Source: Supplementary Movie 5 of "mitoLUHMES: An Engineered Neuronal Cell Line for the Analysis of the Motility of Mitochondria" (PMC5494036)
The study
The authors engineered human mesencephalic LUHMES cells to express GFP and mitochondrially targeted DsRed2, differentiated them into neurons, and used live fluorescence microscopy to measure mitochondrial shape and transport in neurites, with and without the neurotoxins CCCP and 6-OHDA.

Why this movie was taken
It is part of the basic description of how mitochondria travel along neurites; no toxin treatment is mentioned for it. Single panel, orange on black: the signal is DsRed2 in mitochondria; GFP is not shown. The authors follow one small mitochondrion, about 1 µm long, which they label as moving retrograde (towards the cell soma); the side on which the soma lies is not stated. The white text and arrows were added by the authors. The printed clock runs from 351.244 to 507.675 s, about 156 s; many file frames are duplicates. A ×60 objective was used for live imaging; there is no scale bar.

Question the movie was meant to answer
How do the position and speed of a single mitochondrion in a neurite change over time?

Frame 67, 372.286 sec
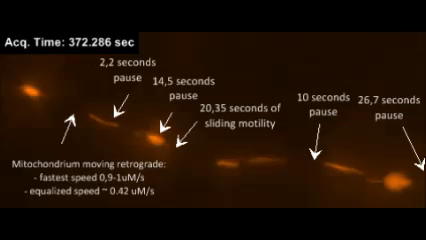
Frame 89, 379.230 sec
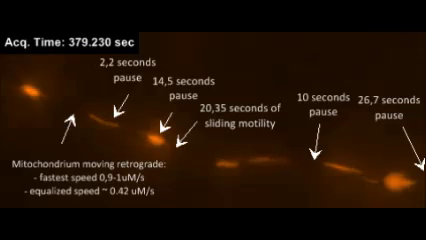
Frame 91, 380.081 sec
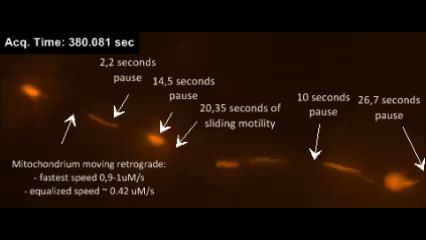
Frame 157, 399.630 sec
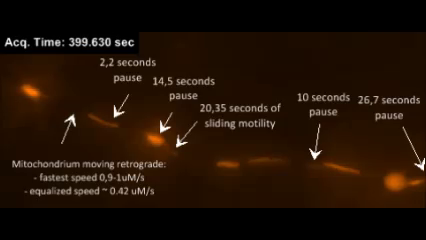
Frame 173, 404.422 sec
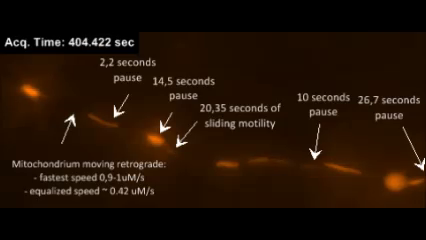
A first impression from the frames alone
Two thin mitochondrial bodies leave opposite sides of the rounded mass almost together. Seen: the mass, its thin process and its taper look unchanged from 351 to about 378 s. Within about 3-5 s the process then detaches and runs away at about 1 µm/s (if the followed organelle is 1 µm long), while the taper lengthens the other way into a slender rod. Known: opposing motors can pull on one mitochondrion, and midzone fission leaves two motile daughters. Inference: either one tubule lying across the mass divided and its daughters went to opposite motors, or two overlapping mitochondria were released by one local event. Near-simultaneous onset after at least 27 s of rest is hard to explain as two independent starts, but this is one event and no cut is resolved.

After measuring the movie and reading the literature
Two mitochondria leave a parked one together
In one event, two mitochondria resting against a large immobile one start moving in opposite directions within about a second of each other, one running off fast and the other creeping out; their different brightness favours two separate organelles over one cut in half, but the movie cannot settle it.

What cannot be tested comes first: there are no frames before 351 s, no marker of matrix continuity and no fission label, so whether the two bodies were ever one is not decidable here. This is one event in one neurite; none of four other single-neurite movies showed the same double departure.

Seen: a large rounded mitochondrion has a faint strand on its left and a taper on its right. Both change at 379.2 s (frame 88): the strand begins to leave and the taper steps outward. A compression key frame at frame 91 sharpens the picture, but the change starts before it and persists, and the other mitochondria and the mass do not jump. The onset is less sharp than first claimed: the taper may have crept before, the codec can hide small motion, and by a fixed threshold the strand tail first moves at frame 91.

The movements are not alike. The strand travels left as a whole at about 5.5 px/s, roughly 0.8 um/s on an inferred scale, slides over the next rod and crosses the rest of the field. As the followed organelle, labelled retrograde, goes right, this body is anterograde by inference. The right body moves about 9 px in 4 s, then creeps, with a clear gap some 40 s later.

Two separate parked mitochondria is the favoured reading. The left body is about three to five times dimmer than the right before and after, and the mass does not recoil. Movie 2, probably the same neurite later, shows a traveller reaching a dense mitochondrion and a thin process then resting on its far side for about a minute. Against this reading stand the common onset, a left body that measures somewhat longer later than the visible strand, and the fact that a thin tail could be dimmer than its parent.

Opposite-going fission is visible in Movie 4 under the authors' arrowhead, with the halves well apart within about three seconds, so the kind of event is already in the paper. The paper also says that motile mitochondria stop at stationary ones and often leave faster or reversed. Fly axons show frequent fusion and fission between stationary and moving mitochondria, and loss of thin tails is known in cell lines.

What remains new is the shared onset of one pair. Chance would give it about 1% of the time for two preselected bodies, but the pair was picked afterwards. Its cause is untested.

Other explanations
(1) One tubule lying across the mass, or a thin tail of the mass, divides and the parts go opposite ways: about 30%. For: common onset, near-collinearity, opposite-going fission in Movie 4, slight apparent lengthening of the left body. Against: brightness difference, no recoil of the mass, no resolved cut. A thin tail may be dimmer than its parent, so not excluded. In the Movie 4 fission the second half's leading edge moved only after the first half's (frame 209 against 203), so even a known fission there did not give a perfectly common start.
(2) Elastic recoil of a broken tubule into the rod: under 5%. Against: the strand passes the rod and continues for 100+ s.
(3) Compression, splice, stage jolt or focus step mimicking onset: about 5%. The I-frame at 91 sharpens the step, but changes begin at 88 and persist, and other mitochondria do not move.

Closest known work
PMC5494036 (source; opened): nearest. Same cells; stops at stationary mitochondria followed by renewed motion, and opposite-going fission in Movie 4. What is left as new: only this one pair setting off within about 1-2 acquisitions from both sides of a stationary mass.
PMC4705540 (opened, passages): fly axons; 27 of 35 fusion/fission events were between stationary and moving mitochondria, including combined fusion and fission; it notes that overlap can be brief or long and demands a size change before calling fission. Differs: in the passages read, no synchronised opposite departures.
PMC10998583 (opened, passages): tail-autotomy fission, a thin tubule protrudes from a mitochondrial body and disconnects, driven by force. Similar in shape to the strand; differs: COS-7, U2OS and other cell lines in the passages read, one-sided.
PMC2771091 (kiss-and-run, Liu et al. 2009): could not be opened; known from its citation in PMC4705540.
PMC5679753 and PMC3359327: search abstracts only.

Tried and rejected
Elastic recoil into the rod (rejected: body emerges beyond it). Stage jolt (rejected: other centroids stable). Recoil of the mass (none seen, about 0.05 px, within codec uncertainty). Pure codec artefact (rejected: onset precedes the I-frame and persists). Earlier frames of the same neurite (not available; Movie 2 is later). The 1% chance figure is not used as proof: post hoc, n = 1. Not run: brightness comparison of the two halves of the Movie 4 fission; quantitative rate of motion starts in the other movies.

